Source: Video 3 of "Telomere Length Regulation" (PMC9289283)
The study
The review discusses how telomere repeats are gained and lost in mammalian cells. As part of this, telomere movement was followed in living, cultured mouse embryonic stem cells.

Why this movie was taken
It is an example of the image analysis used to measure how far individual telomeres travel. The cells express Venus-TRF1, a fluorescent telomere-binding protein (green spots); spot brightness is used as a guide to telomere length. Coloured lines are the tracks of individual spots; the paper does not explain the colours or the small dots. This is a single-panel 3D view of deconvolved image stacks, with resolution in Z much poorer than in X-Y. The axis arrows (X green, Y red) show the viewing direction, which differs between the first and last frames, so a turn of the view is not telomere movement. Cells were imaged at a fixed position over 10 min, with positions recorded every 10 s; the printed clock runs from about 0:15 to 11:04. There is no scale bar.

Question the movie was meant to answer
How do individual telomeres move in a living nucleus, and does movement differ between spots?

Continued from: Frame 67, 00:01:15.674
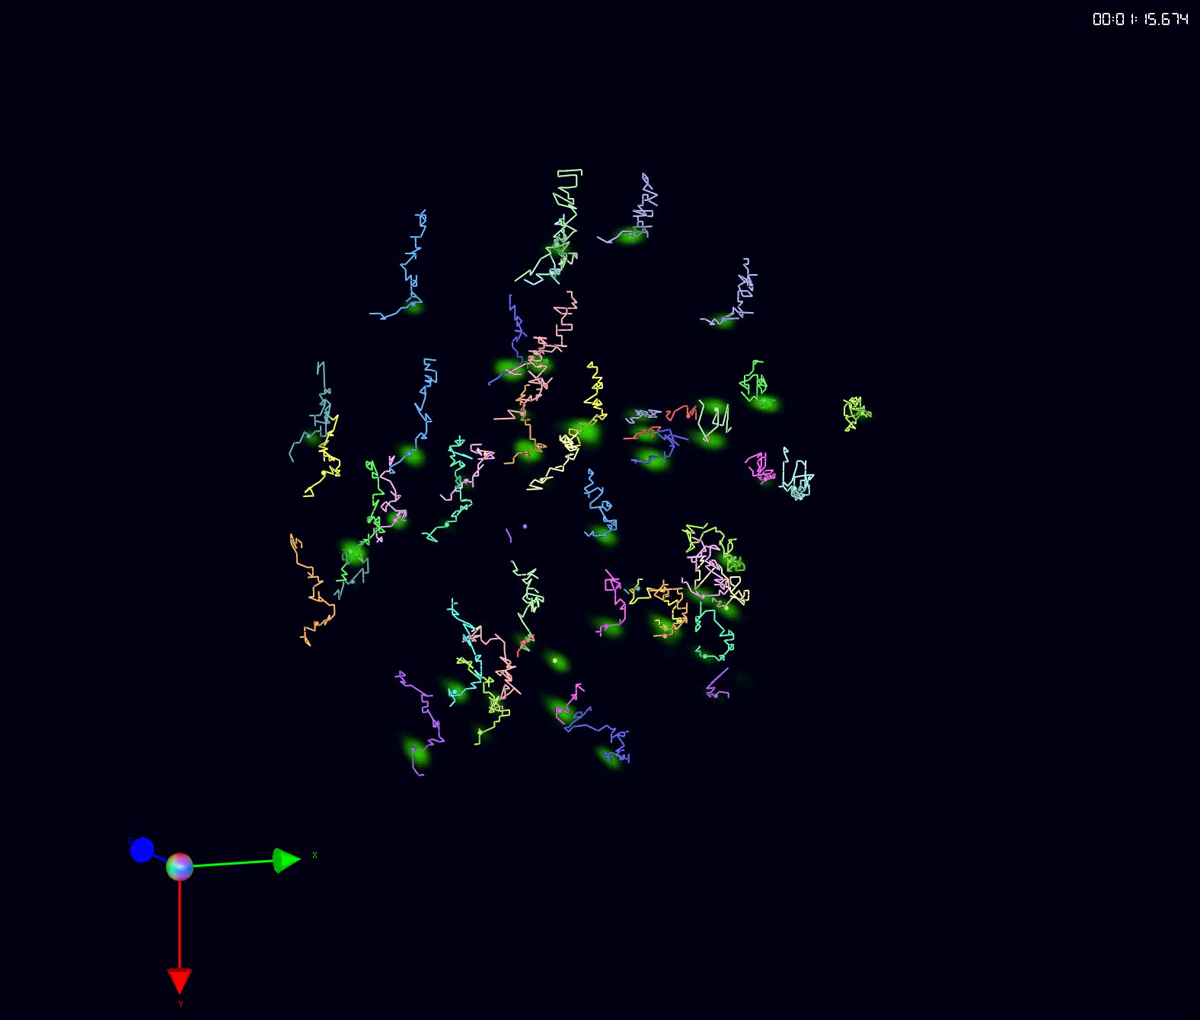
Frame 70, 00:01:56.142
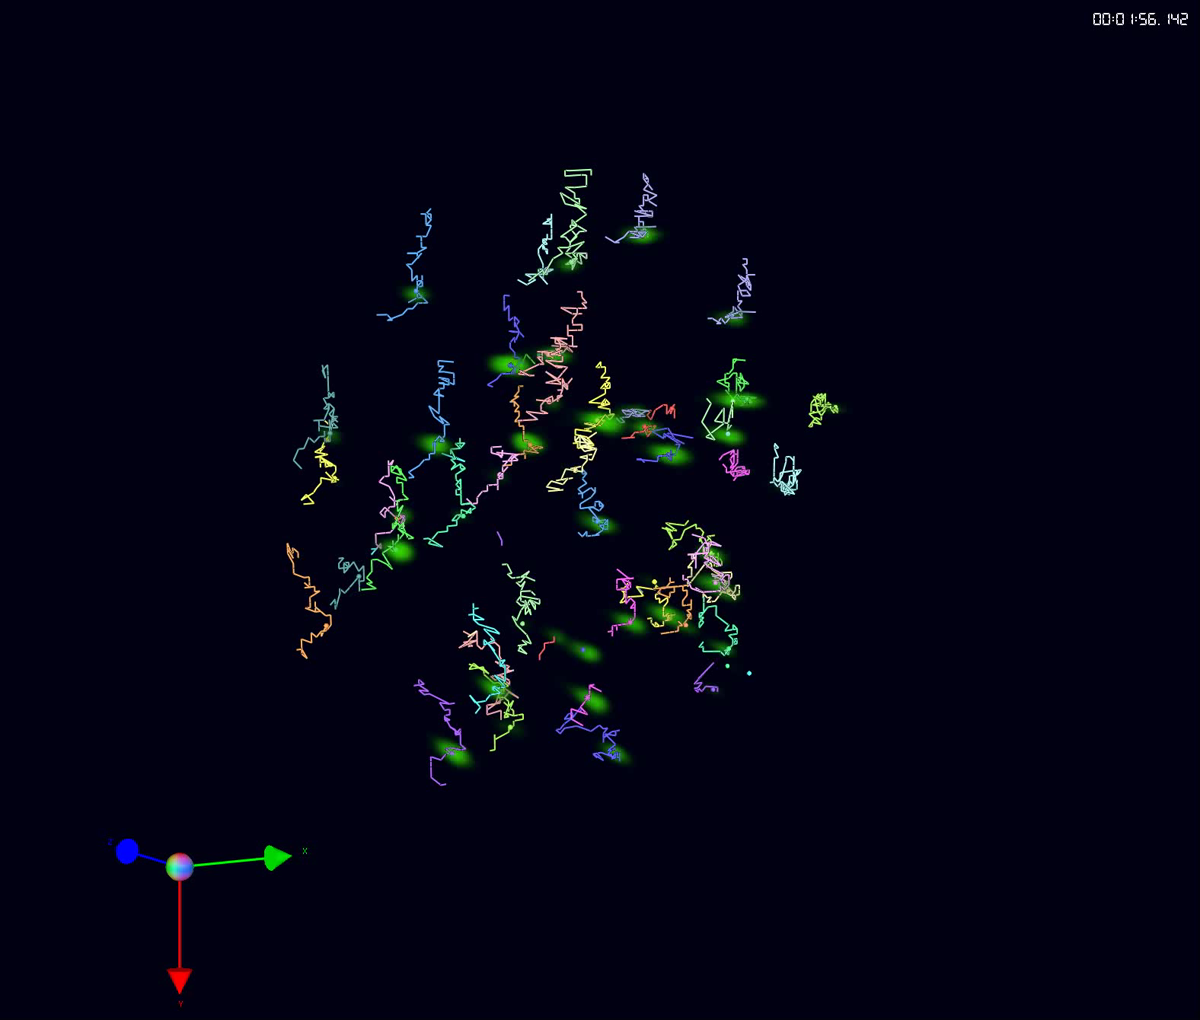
The nucleus is passing from its early sideways shift into the upward drift, and its clockwise turn has stopped. The upper-left end rounds the bend in its track and begins to climb, and another on the left flank also rises; the two upper-right ends are still moving sideways toward their bends, and most right-flank telomeres advance less. The upper ends no longer outrun the lower ones sideways, so this unevenness does not fit a rigid turn; deformation of the nucleus or local chromatin wandering is likelier. Much of the upward movement comes in the last twenty seconds.

Two neighbouring telomeres on the right flank now overlap as one elongated spot, but their tracks converge too, so they are probably lining up at different depths rather than clustering. Conversely, two entangled paths at the top come apart, as do two on the left flank. Most spots lengthen as the view tilts toward the poorly resolved depth axis, supporting an optical cause.

One bright lower-central telomere carries only a dot whose colour changes, probably detections not linked into a lasting track, so the tracks may not sample every end.

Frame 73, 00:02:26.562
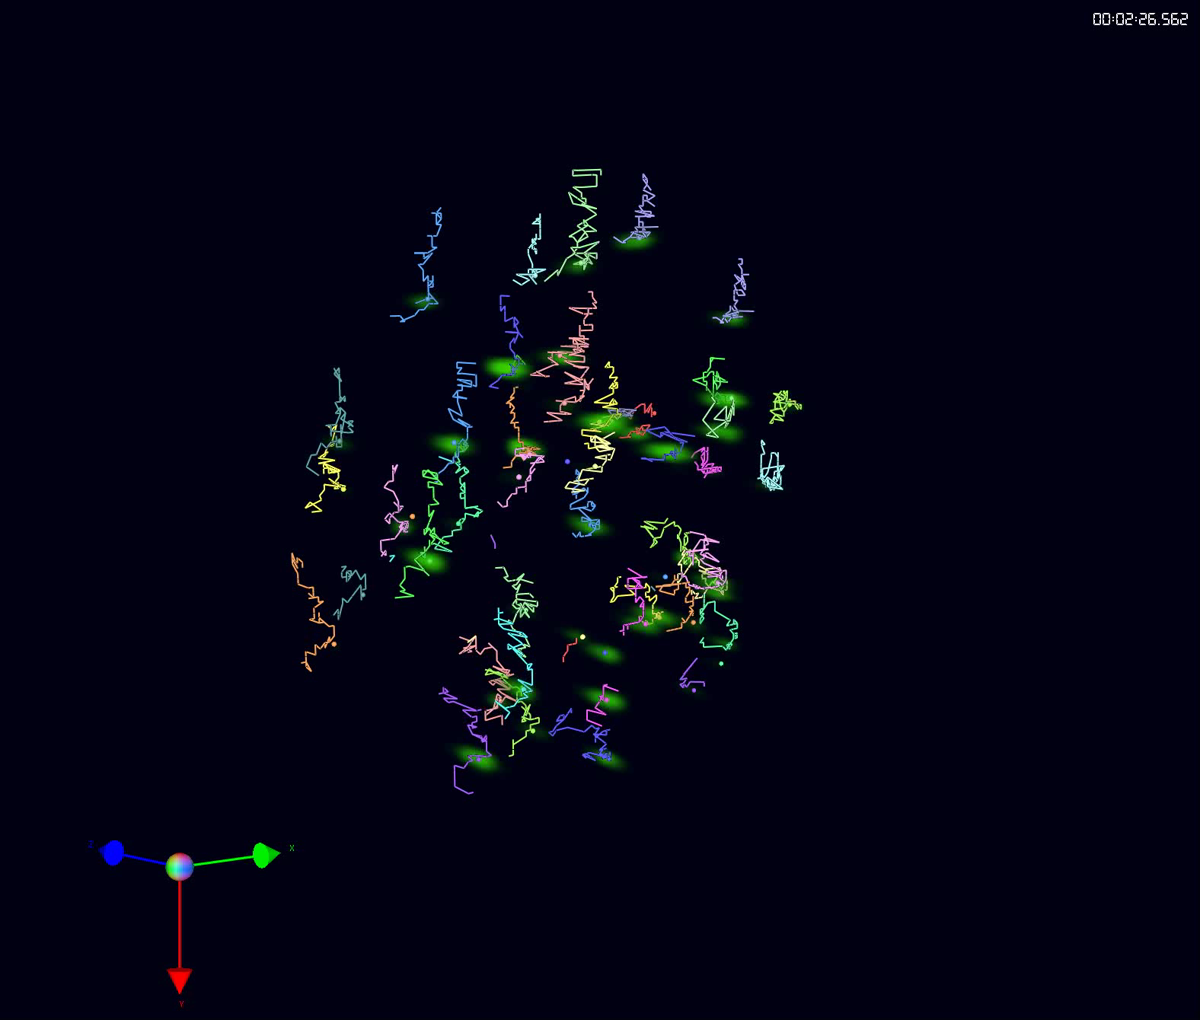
The nucleus has paused its climb and slips back slightly. The upper-left telomere, which had just rounded its bend, slips part of the way back down its track, and a faint left-flank end retreats similarly. The slip is mainly between about 2:06 and 2:16, and on average the other telomeres share a smaller version of it, so much of it is movement of the whole nucleus or the stage. The nucleus does not measurably turn about the first-pass viewing axis. Because ends toward the left of this view slip most, it may be tipping slightly in depth, but local chromatin wandering could also contribute.

Most other change comes from the turning view. On the left flank, a bright telomere and a fainter one move apart along with their tracks, so they probably lie at different depths; the overlapping right-flank pair now looks like one spot, again probably without clustering.

Several lone dots appear or vanish between time points around dim or unseen spots. They may be brief detections of weakly labelled ends, which would bias the tracked set toward brighter, perhaps longer, telomeres.

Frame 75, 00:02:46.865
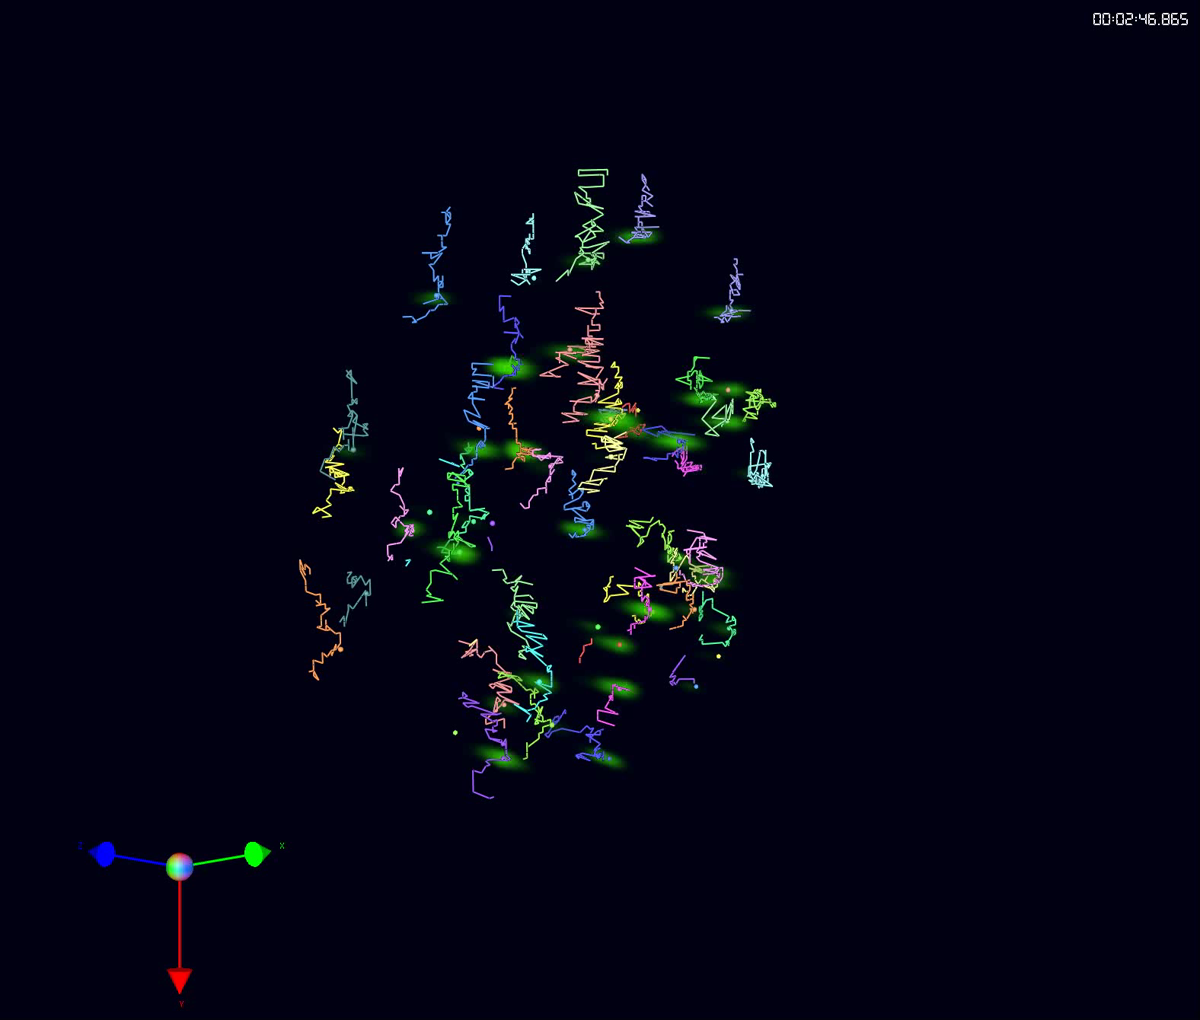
The nucleus is starting to climb again and is probably tipping in depth as it does so. The right flank of this view leads: most of its telomeres step upward, as do two bright ends low in the centre, while several on the left flank stay level or slip slightly. Most of this comes in the last ten seconds. The view is turning about a near-vertical axis, so it hardly alters height, and the rise is visible against the telomeres' own tracks. In the first pass the same seconds show an upward and sideways step with no measurable turn. The telomeres that lead differ from those that lag mainly in depth, which fits tipping better than a turn about the original viewing axis.

One motion does not fit a rigid movement. On the left, a bright telomere climbs while the fainter one above it sinks a little, cutting their vertical gap by roughly an eighth. That probably reflects local chromatin wandering, although blurred, overlapping spots could contribute.

On the upper right flank, one spot resolves from its neighbours as their tracks separate, again parallax between different depths.

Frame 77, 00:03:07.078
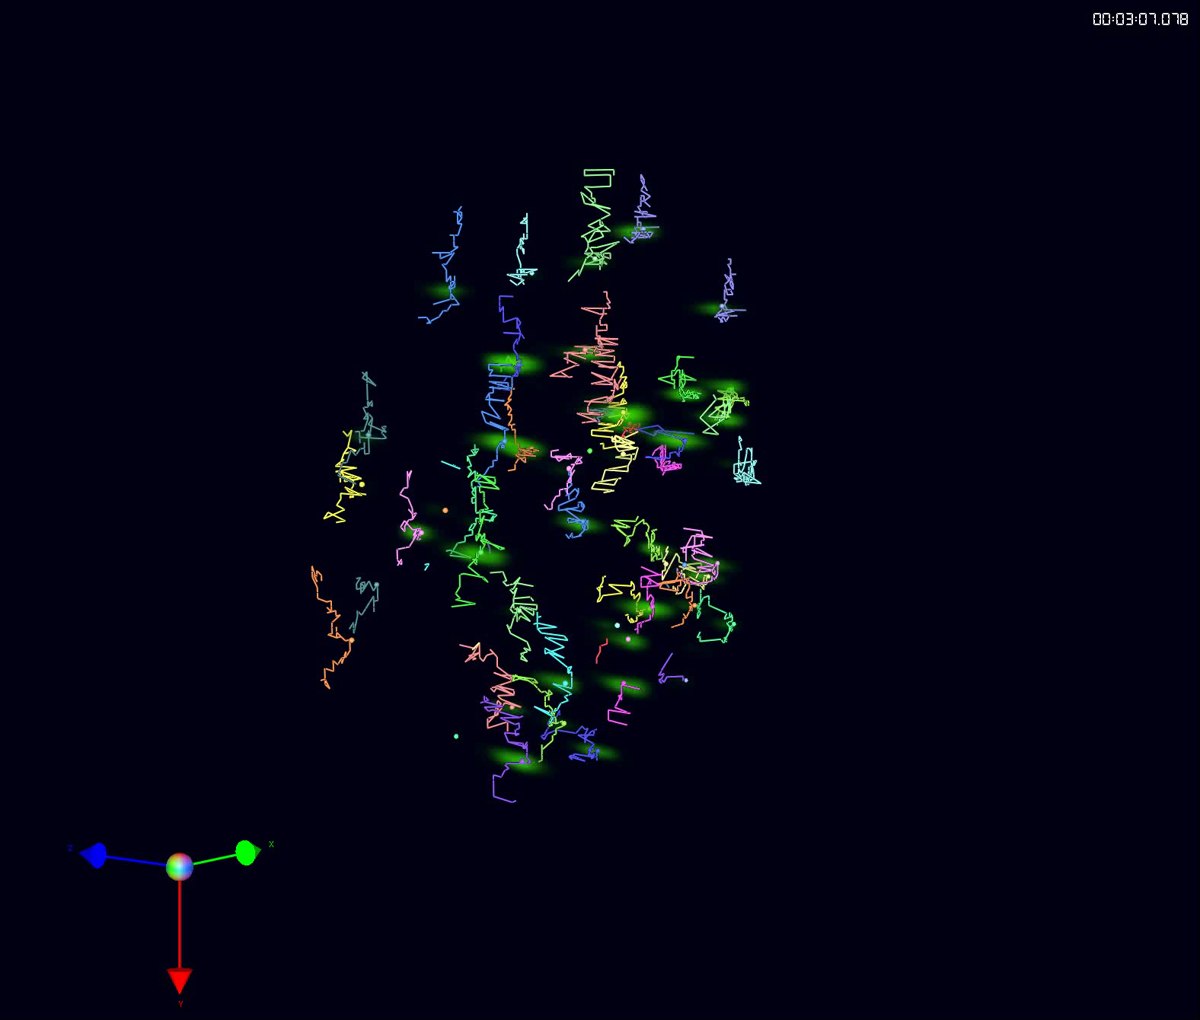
The nucleus is still climbing slightly, and its brief tipping in depth has probably begun to reverse, because the left flank of this view now leads. Several faint left-flank telomeres hold level or nearly so for ten seconds, then step clearly up their own tracks in the next ten. Upper and central bright ends rise less, and most right-flank and lower ends only slightly. A small tip back in depth, less than the first one, fits this; turning about the first-pass viewing axis stays within about half a degree. The near-simultaneous step suggests a shared push on the nucleus rather than many independent chromatin movements, although uneven deformation could look similar.

The left-flank telomeres do not all join in: one hardly advances along its track while others nearby climb. Local tethering may differ there, but depth blur limits how far this can be judged.

Two separate telomeres left of centre now merge into one elongated spot, but their tracks converge too, so this is probably alignment along the view rather than telomere association.

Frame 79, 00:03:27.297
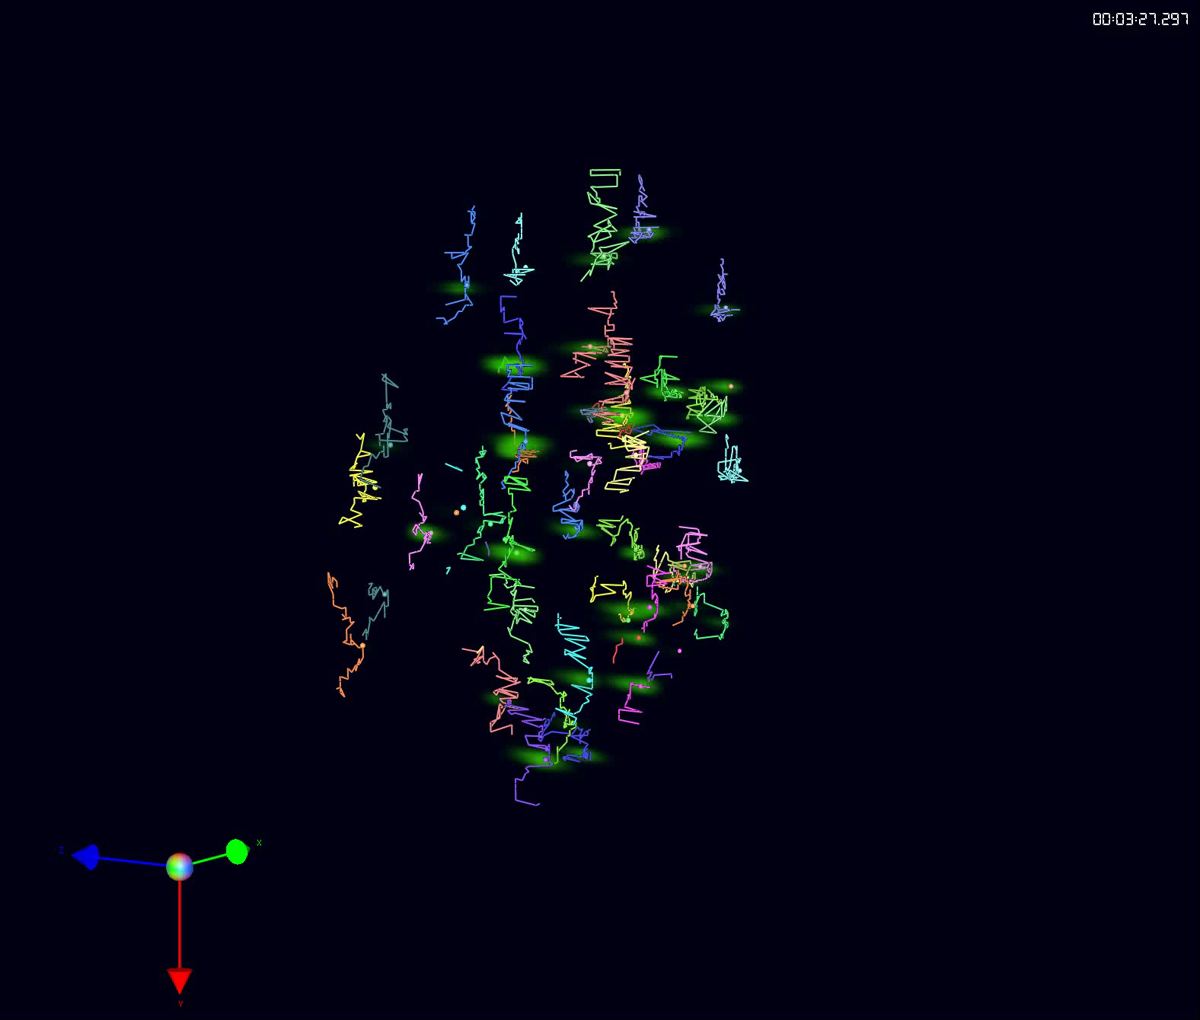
The nucleus has nearly stopped climbing but is turning again, by about one degree clockwise about the first-pass viewing axis. Head-on, this raises the first-pass left flank while the right flank sinks slightly; here that axis lies mostly across the view, so the turn is easily missed and ends at the top, centre and right shift only slightly. The left-flank telomeres of this view that stepped up their tracks just before now hold almost the same places along them, so that step was a brief burst, as intermittent cytoskeletal forcing might produce.

Most visible change is parallax. The merged bright spot left of centre becomes more compact as its two tracks overlie each other, supporting alignment at different depths rather than telomere association. Just below, two overlapping paths come apart; the bright telomere stays with one, while the other belongs to a much fainter end.

With depth now lying largely across the view, many tracks show repeated side-to-side zigzags in that direction. These probably reflect imprecise depth localization, so summed 3D path lengths would overstate telomere mobility.

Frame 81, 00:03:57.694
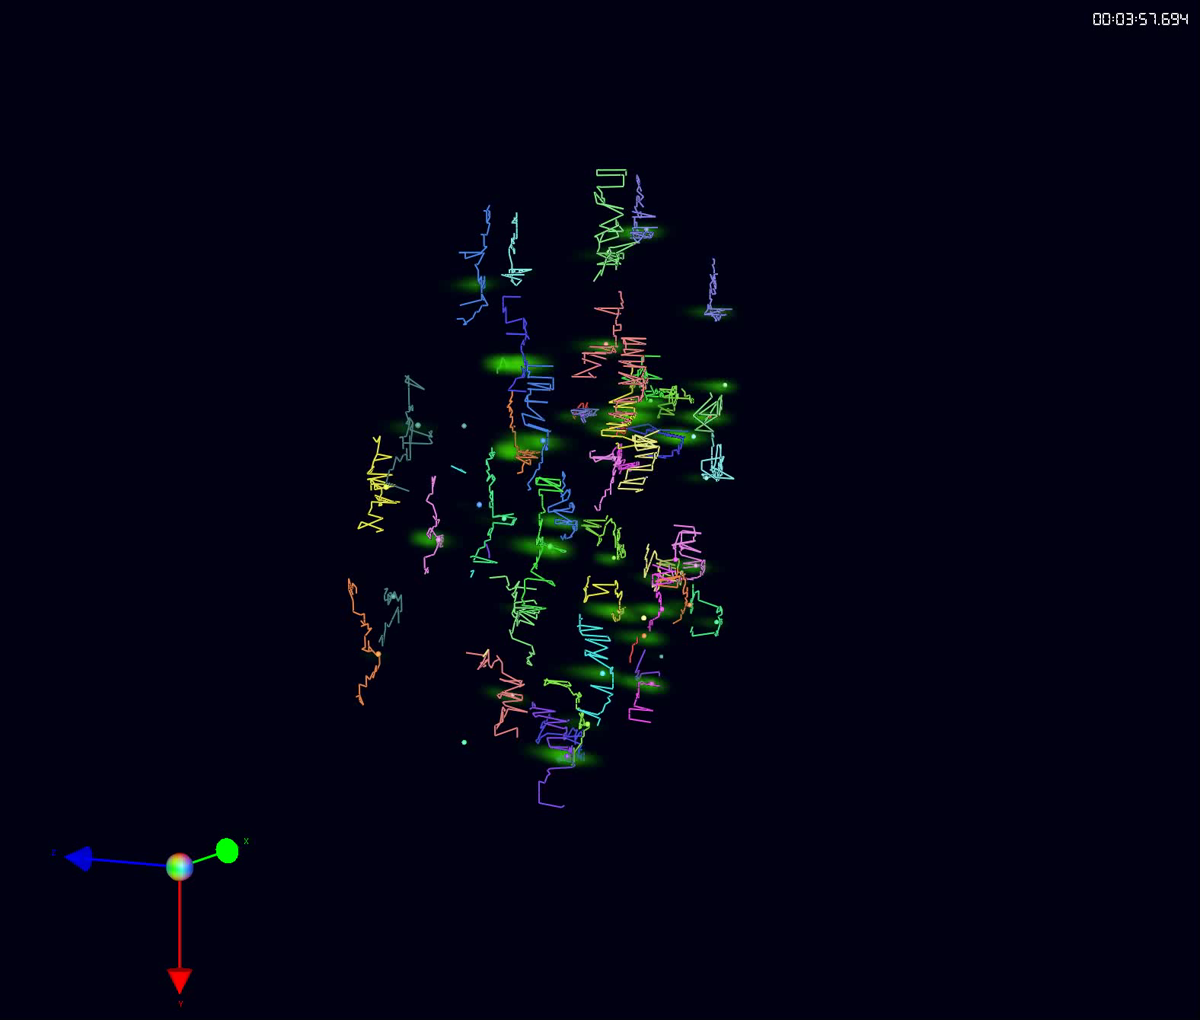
The nucleus continues its slow clockwise turn, by a little more than one degree about the first-pass viewing axis, so most telomeres move only slightly, those on the first pass's left flank upward and those on its right flank downward. One end makes a larger step of its own. A faint telomere on the left flank climbs clearly up its track, mostly in the first twenty seconds, and stays there, rising about twice as far as the turn would carry it. Its bright neighbour below sinks slightly and another end lower on that flank barely moves, so no rigid shift or turn explains all three. Local chromatin loosening or wandering is likely, though its faintness makes mislocalization possible.

The merged bright spot left of centre separates again into two telomeres as their tracks part, strongly supporting alignment along the view rather than association. Conversely, two spots at the bottom merge as their tracks converge.

Because the first-pass viewing axis now runs mostly across the view, left-right differences in rise here reflect mainly depth tipping, and turns like this one are better judged from the first pass.

